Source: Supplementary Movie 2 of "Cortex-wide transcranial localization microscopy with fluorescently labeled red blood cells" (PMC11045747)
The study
The authors inject a small fraction of DiD-stained (deep-red) red blood cells into mice and localize and track them with a fast widefield camera to map cortical vessels and blood flow velocity, alongside epifluorescence calcium imaging of neurons.

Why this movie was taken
It records both signals together in an anaesthetised Thy1-GCaMP6f mouse with a cranial window, during electrical stimulation of the right whisker region (4 Hz pulses, 8 s per cycle). Left panel: GCaMP signal change, ΔF/F, colour scale -5 to 5%, over the brain surface image, in which vessels look dark. Right panel: flow velocity change, Δv/v, colour scale 0 to 20%, over the vessel map built from tracked cells; velocity maps in the study are generally reconstructed at 1 Hz. White dashed outlines mark matching areas in both panels; their meaning is not stated in the frames. The printed clock runs from -5.0 to 19.9 s, with a Stim. label. Scale bars 0.5 mm.

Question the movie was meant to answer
Do neuronal calcium and blood flow velocity change with whisker stimulation, and if so where and when?

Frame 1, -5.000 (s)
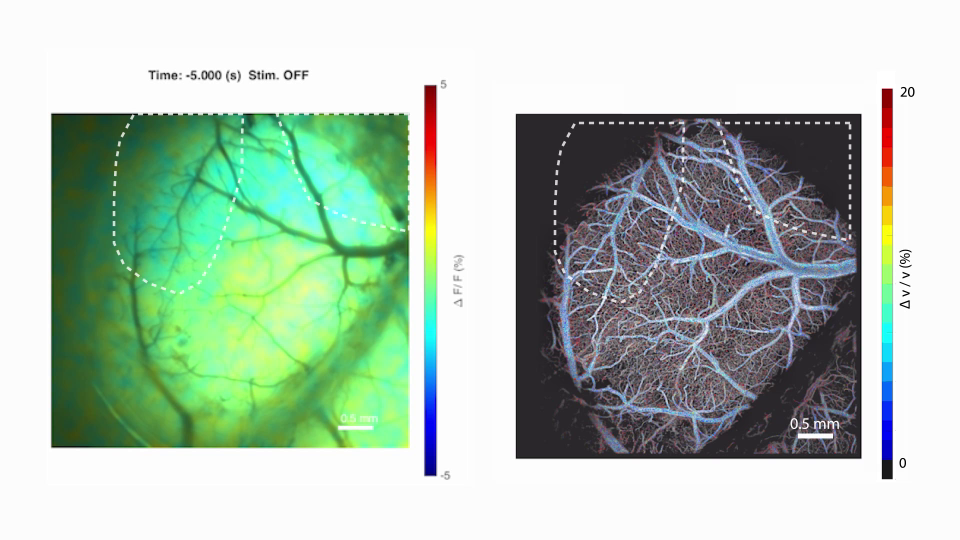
The system is the living cortex of an anaesthetised mouse, where neurons and the vessels that feed them share the same tissue. GCaMP6f, driven by Thy1 mainly in excitatory pyramidal neurons, brightens when spiking lets calcium in. Large pial vessels branch over the surface and connect with a dense bed of fine vessels, which tracked red cells trace in the velocity map. From other work, whisker input travels through brainstem and thalamus to the opposite barrel cortex. Active neurons, interneurons and astrocytes then release signals such as nitric oxide, prostaglandins and potassium, which relax arteriolar muscle. The lower resistance lets blood flow faster, usually about a second behind the neurons. The 4 Hz stimulation will test this neurovascular coupling.

Now, five seconds before stimulation, the cortex is at rest. Calcium sits near baseline, with shallow, smooth patches slightly below zero in and between the upper parts of the outlined areas and slightly above zero in the cortex between the large vessels. These probably reflect spontaneous activity under anaesthesia, though blood absorbing GCaMP light could contribute. Flow shows no focal acceleration: the vessel tree looks alike inside and outside the outlines, so red cells are probably moving at their resting speeds.

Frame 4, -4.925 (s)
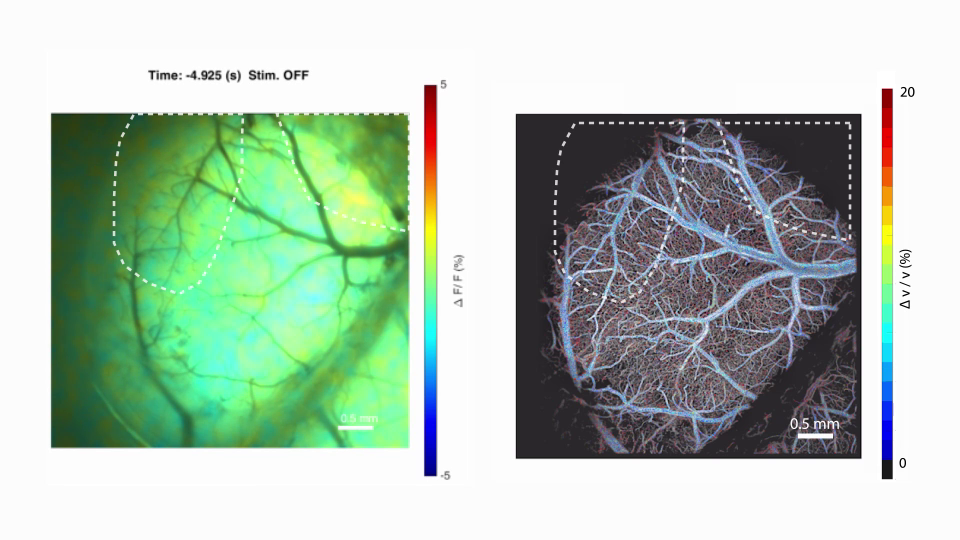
Resting cortical activity is probably shifting between regions without any whisker input, as stimulation is still off. Within 75 ms the earlier calcium pattern partly reverses. GCaMP6f signal climbs from slightly below zero to near or slightly above it in the upper outlined areas, most clearly in the smaller one beside the large branching vessel, while the central cortex between the vessels slips from slightly above zero to slightly below. The swings are only about 0.5% on average and about 1% locally, but they are broad and progressive, which fits pyramidal populations drifting in and out of weak synchronous firing, as happens under anaesthesia. GCaMP6f can follow changes this fast.

The speed makes slow changes in blood volume a less likely cause than my first note allowed, though heartbeat pulsation or residual noise could contribute. Red cell velocity shows no visible change. That does not rule out coupling, because vessels respond more slowly than this and maps rebuilt about once per second could not resolve it.

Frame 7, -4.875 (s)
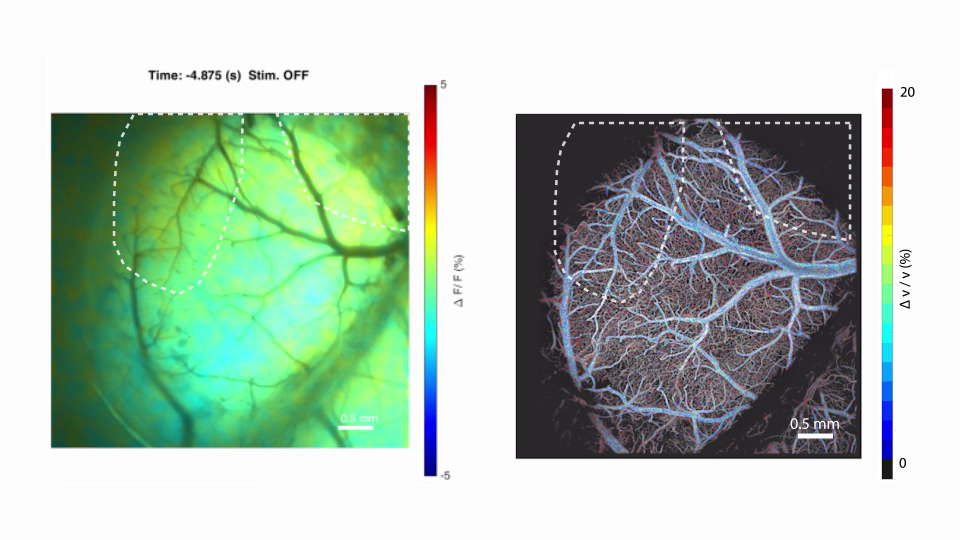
The resting cortex keeps drifting the same way, with no whisker input to drive it. Over these 50 ms, GCaMP6f signal rises slightly through much of the larger outlined area, which now joins the smaller one just above baseline. In the smaller area the local peak flattens into a more even, weakly positive signal. Cortex below the larger outline, near the long vessel at the window's edge, slips to about 1% below baseline. A third sample moving the same way makes random frame noise a less likely sole cause. Neighbouring pyramidal populations are probably entering and leaving weak synchronous firing at different moments, perhaps as part of a slow wave, though no clear travelling front is visible and a heartbeat-linked change in blood absorption could still contribute.

Red cell velocity shows no visible change, so these small calcium swings give no evidence yet about coupling. They do show the background fluctuation that a whisker response must exceed.

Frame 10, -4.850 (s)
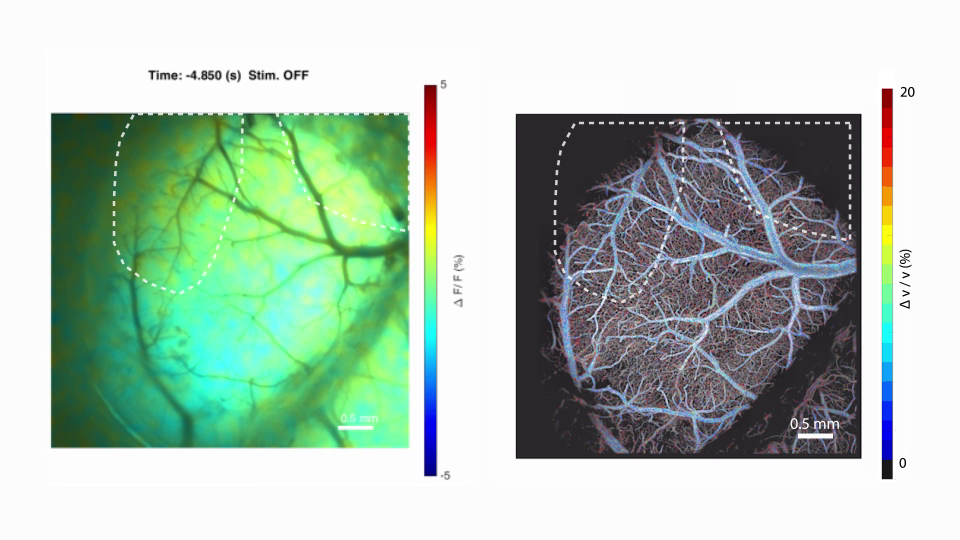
The resting cortex holds nearly the same activity pattern over these 25 ms, with stimulation still off. GCaMP6f signal stays slightly above baseline across the upper cortex, including the tissue between the two outlined areas, where it may edge up a little. It stays slightly below baseline in the central and lower cortex. The fine mottling that shifts within these regions is no larger than frame-to-frame flicker.

This persistence is expected if weak pyramidal firing drives the signal, because GCaMP6f fluorescence usually takes 100 ms or more to decay. It also modestly weakens the heartbeat explanation: an anaesthetised mouse's heart typically beats every 100–200 ms, so a pulse-driven rise would probably have begun to reverse by now, although the heart rate here is unknown. The raised signal spans the outlines and the cortex between them, so this background activity is not confined to either area. Red cell velocity shows no visible change.

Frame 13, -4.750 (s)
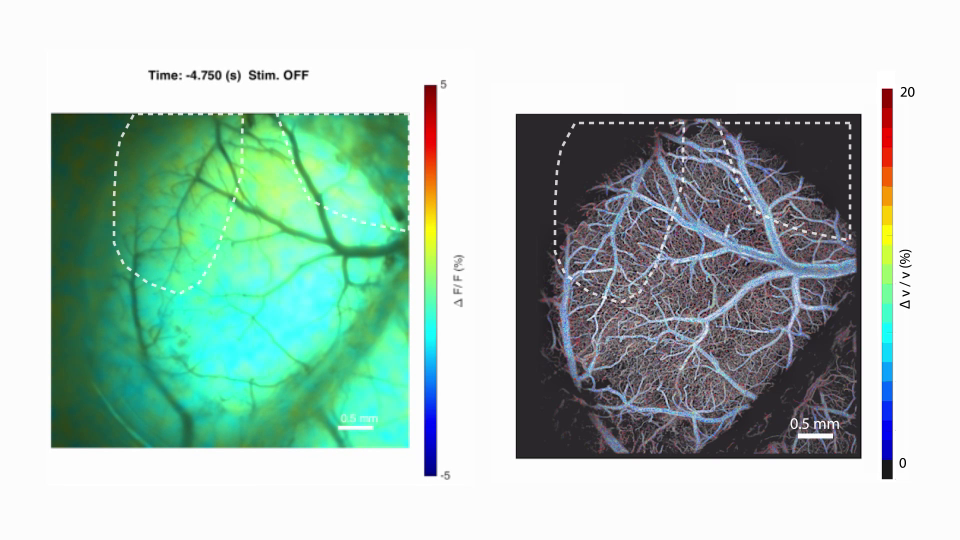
Weak resting activity is now subsiding across most of the cortex, still without whisker input. Over 100 ms the below-baseline GCaMP6f signal extends from the lower cortex through the central cortex, reaching roughly 1–1.5% below baseline. The smaller outlined area then falls from slightly above baseline to near or slightly below it, and the larger one slips back towards baseline. Only the cortex between them clearly stays slightly positive.

The order, central cortex first and the smaller outline later, suggests pyramidal populations falling quiet at different times, with calcium being cleared and GCaMP6f dimming over about 100 ms. It could be the trailing side of a slow wave, but the spread is too diffuse to establish one.

This reversal softens my last note's argument against a pulse-driven signal: a slower heartbeat, or breathing, could still contribute, although the regional timing favours some neuronal component. Red cell velocity shows no visible change.

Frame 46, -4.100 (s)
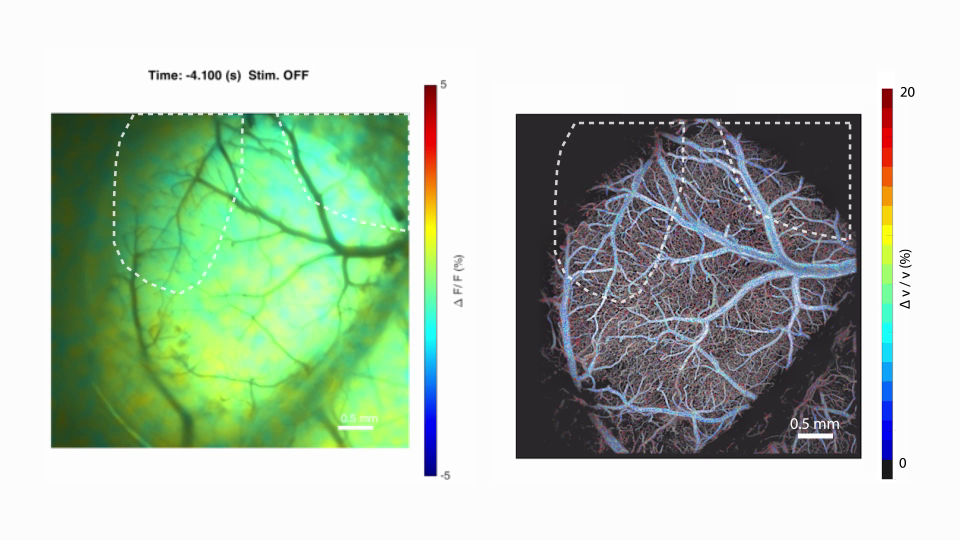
Resting cortical activity has reversed its regional balance, still without whisker input, with two brief, broad upswings on the way. The central and lower cortex, about 1% below baseline at -4.750 s, first brightens together with nearly the whole window at about -4.40 s, most strongly in the central cortex, and falls back to near baseline within about 100 ms. It then stays near or slightly above baseline, while the smaller outlined area and the cortex between the outlines end slightly below. Pyramidal populations probably regained weak synchronous firing in the central cortex as upper regions quietened, consistent with slow fluctuations under anaesthesia.

The second upswing reaches roughly 1% above baseline in the central and lower cortex by -4.175 s, then fades within 75 ms, upper cortex most. Their breadth and quick decay fit pulsing blood absorption or fluctuating excitation light at least as well as firing, so I gave neurons too much credit for the earlier fast swings. The velocity map has stayed the same since the movie began, as a map rebuilt once per second would, so any flow response is untested.

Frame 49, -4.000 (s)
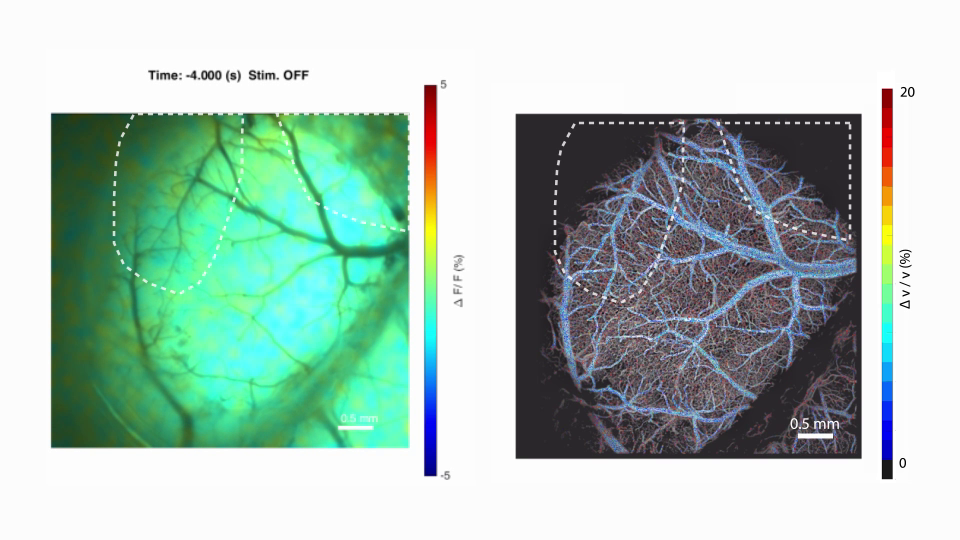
Resting cortex quietens again without whisker input, this time mainly in its central and lower parts. GCaMP6f signal there drops from near or slightly above baseline to roughly 1% below within 100 ms. The central cortex leads by -4.050 s and the lower cortex follows, while the upper cortex between the outlines holds near baseline. Pyramidal populations may be leaving weak synchronous firing, but pulsing blood absorption could produce a similar dip.

The velocity map changes for the first time, in one step at -4.000 s, exactly one second after the movie began. This fits a 1 Hz update, so the unchanging maps before it were one held estimate that could not have shown a response to the calcium swings. Low Δv/v values are redistributed throughout the large vessels, inside and outside the outlines alike, with the average staying near 4%. That probably reflects sampling of sparse tracked cells rather than local vasodilation.

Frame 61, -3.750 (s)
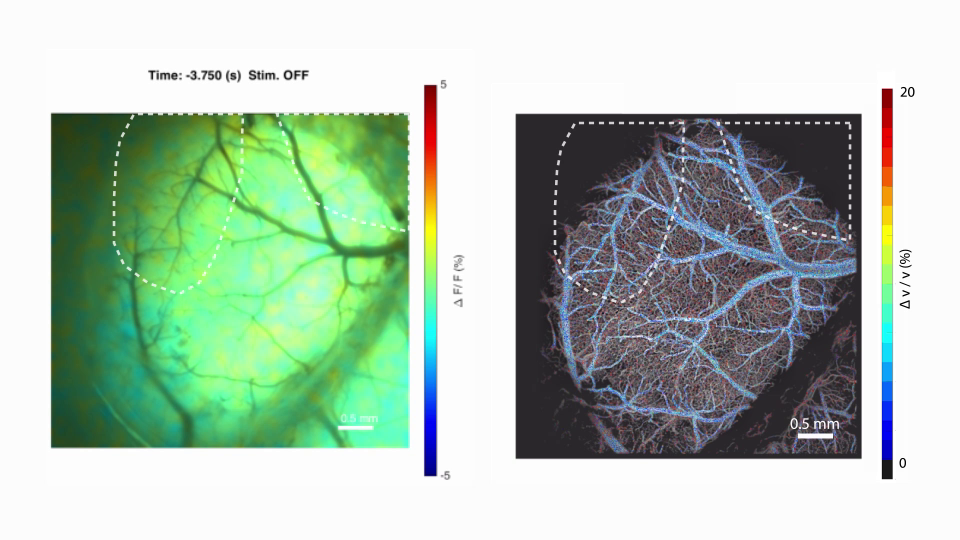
Resting cortex dips and then rebounds without whisker input, and this time the recovery has a direction. GCaMP6f signal first falls across most of the window by -3.875 s, to roughly 1-1.5% below baseline in the central and lower cortex. The upper cortex, including the smaller outlined area, starts recovering by -3.850 s and is at or slightly above baseline by -3.800 s while the lower cortex still lags. By -3.750 s central and lower cortex have also risen, to about baseline.

This ordered spread over a few millimetres in about 100 ms strengthens the slow-wave idea: pyramidal populations probably re-enter weak synchronous firing one after another, recruited through corticocortical or thalamic connections. Flickering excitation light should lift all regions together, so it explains this rise poorly, although pulsing blood absorption could still contribute.

The velocity map shows no visible change, as expected if the -4.000 s estimate is being held, so any vascular response is untested.

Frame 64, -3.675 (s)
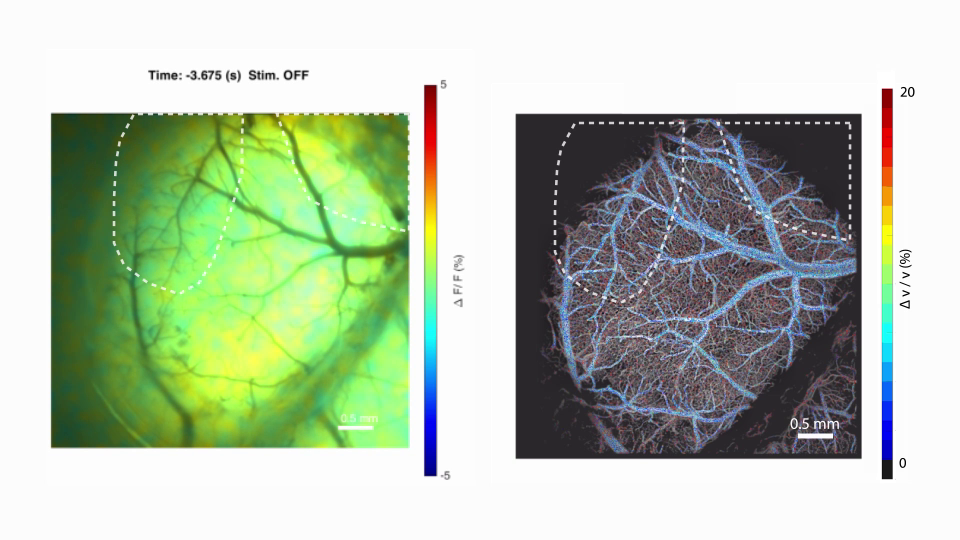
The resting cortex's upswing now builds most strongly in its lower part, still without whisker input. GCaMP6f signal there first rises in patches by -3.725 s. By -3.675 s these have merged into a broad region close to 1% above baseline, reaching tissue beside the long vessel at the window's edge that was below baseline 75 ms earlier. The central cortex and most of the smaller outlined area stay near baseline, with another modest rise at the top of the cortex between the outlines.

Lower pyramidal populations are probably joining weak synchronous firing late, as the slow-wave idea predicts. However, the separate rise at the top argues against one simple front moving downward. Uneven growth fits uniform light flicker poorly, though breathing- or pulse-linked blood absorption remains possible. The velocity map is unchanged, so it gives no new test of coupling.

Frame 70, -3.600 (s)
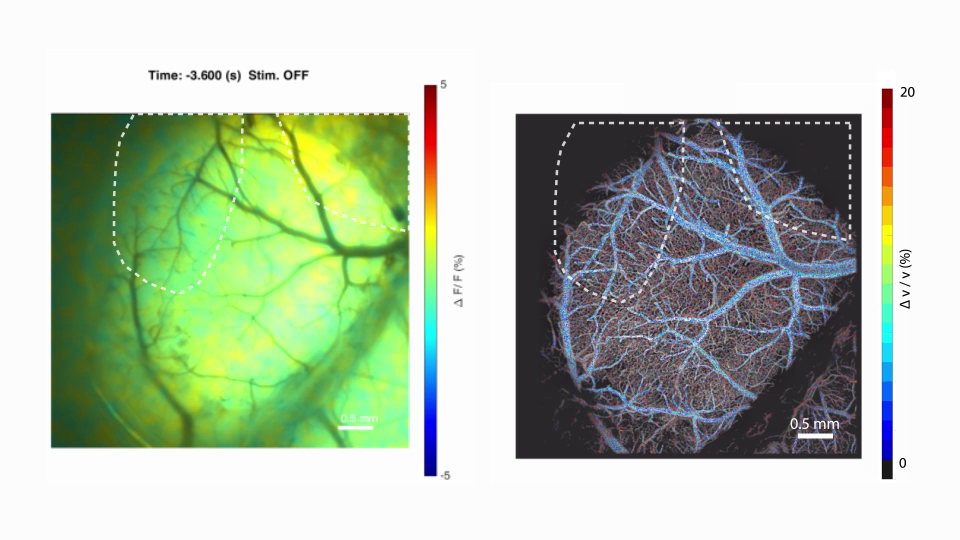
Resting activity now shifts from the lower cortex to the smaller outlined area, still without whisker input. In the lower cortex, the broad GCaMP6f rise breaks into patches by -3.625 s and sinks towards baseline. The smaller area is already brightening by then, and by -3.600 s it reaches roughly 1-1.5% above baseline, most strongly beside the large branching vessel at its upper end. Most of the larger outlined area stays at or slightly below baseline.

Pyramidal populations in the smaller area are probably entering weak synchronous firing as the lower ones fall quiet. Opposite changes within 75 ms argue against uniform light flicker or a brain-wide pulse, and the rise fills tissue rather than tracing the vessel, although local blood absorption could contribute. Activity does not simply continue downward, so the single slow-wave front I suggested at -3.750 s looks less likely than several loosely coordinated local events.

The smaller area can thus brighten spontaneously, so a whisker response there must exceed this or recur with stimulation. The velocity map is unchanged.

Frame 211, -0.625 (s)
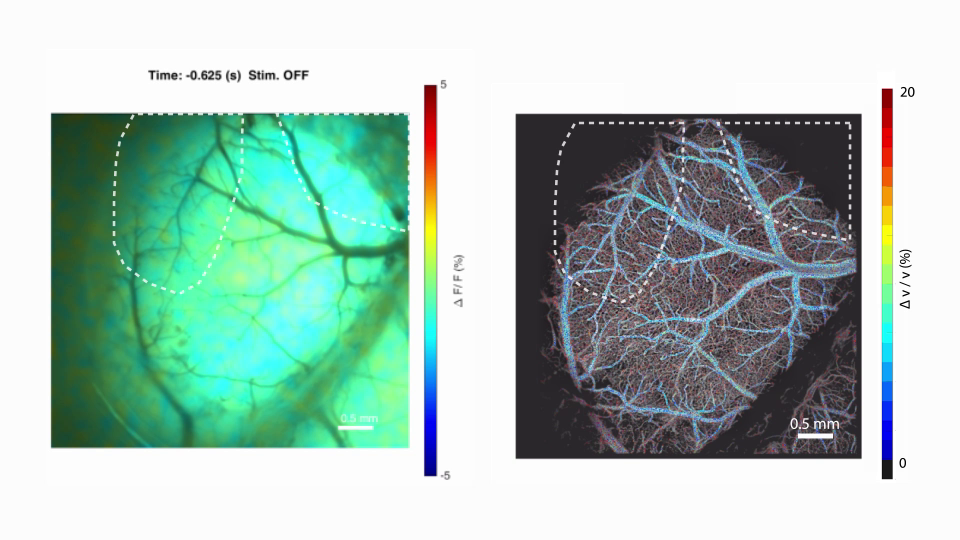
Spontaneous activity now rocks the whole resting cortex, and flow edges up, although stimulation is still off. GCaMP6f signal rises and falls almost everywhere in three large swings peaking near -3.4, -2.7 and -2.0 s. The strongest reaches about 2% above baseline in the central and lower cortex, with troughs of about 1% or more below between the peaks. The spacing of about 0.7 s fits slow waves, which recur at about 0.25-5 Hz in Thy1-GCaMP6f mice under ketamine-xylazine [PMC10011502], but breathing can be this fast under anaesthesia and could contribute through movement or blood absorption. A smaller upswing, at most 1% in the central and lower cortex near -0.850 s, falls to slightly below baseline across the window by -0.625 s. A whisker response must exceed these swings.

Red cells also flow slightly faster: Δv/v steps from about 4% to 5-6% across the surface network at -1.000 s and then holds. Trunks and branches, inside and outside the outlines, all rise, with at most a slightly larger gain in some branches in and beside the outlines. A small rise in blood pressure or slow arteriolar dilation could explain it. If each map pools cells from a window longer than a second, the approaching stimulus could already contribute.

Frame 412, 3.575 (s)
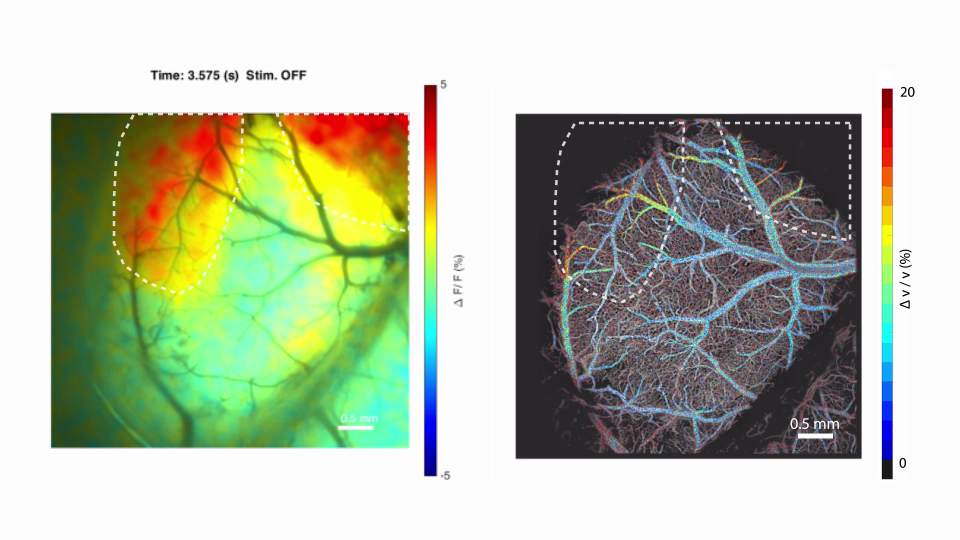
Whisker input now drives neurons and vessels in the outlined areas. From the first pulse at 0 s, each one evokes a burst: GCaMP6f signal starts rising within 25 ms in the larger area, clearly ahead of the smaller one, and both peak about 75 ms after the pulse. The first burst averages about 3% above baseline in the larger area and 2% in the smaller, the third nearly 4% and 3%. This order fits barrel cortex being reached first and exciting a connected area, perhaps whisker motor cortex, though the outlines are unlabelled. After the first pulse, activity spreads on into the lower cortex, which peaks near 0.2 s. From the third pulse, strong and weak bursts alternate, as if neurons have not fully recovered after 250 ms. At 3.575 s parts of both areas still reach 3-4%. Signal between pulses sinks from about 0.7% to over 2% below baseline, through post-burst inhibition, extra blood absorbing light, or both.

Red cells accelerate selectively. In responding branches Δv/v climbs from about 4% at rest to 7% in the 0 s map, 10% at 1 s and 13% by 2-3 s, while most trunks stay near 5-7%. This supports neurovascular coupling, probably through arteriolar dilation. Because branches already stand out in the map labelled 0 s, the estimate probably pools cells over time and blurs the true vascular delay.

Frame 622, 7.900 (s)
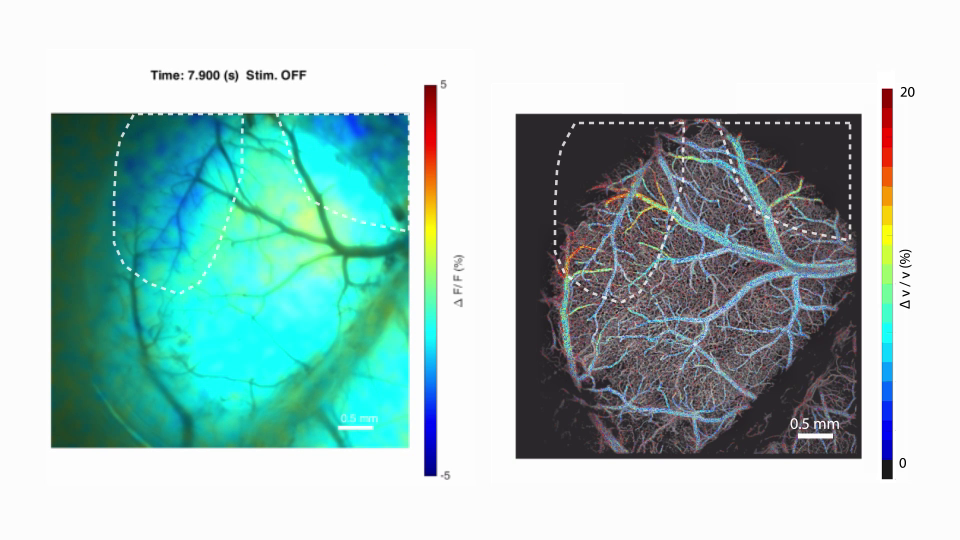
Whisker-evoked bursts weaken through the train and keep alternating in strength, while the vascular response persists. In both areas the pulses on whole and half seconds evoke the stronger bursts, and those between evoke weaker ones. From 4 s on, strong bursts peak about 1.5% above baseline on average and weak ones only near baseline. The 7.500 s pulse still lifts both areas to about 1% above, whereas the 7.750 s pulse only brings them back to about baseline, and signal is falling again by 7.900 s. The last burst therefore looks especially small partly because it is a weak member of a pair.

Two things lower the peaks. The rise from trough to peak is about a quarter smaller than earlier in the train, in strong and weak bursts alike, which fits the strong adaptation of barrel neurons to regular 4 Hz input in anaesthetised mice [PMC6449164]. The troughs also deepen, to about 2.5% below baseline on average. In the larger area these dips partly follow branching vessels, as expected if extra blood absorbs GCaMP light.

Red cell velocity holds at about 14% in the responding branches from 4 s on, while most trunks stay near 5-7%. Arterioles probably remain dilated, integrating neuronal signals over seconds rather than following each burst.

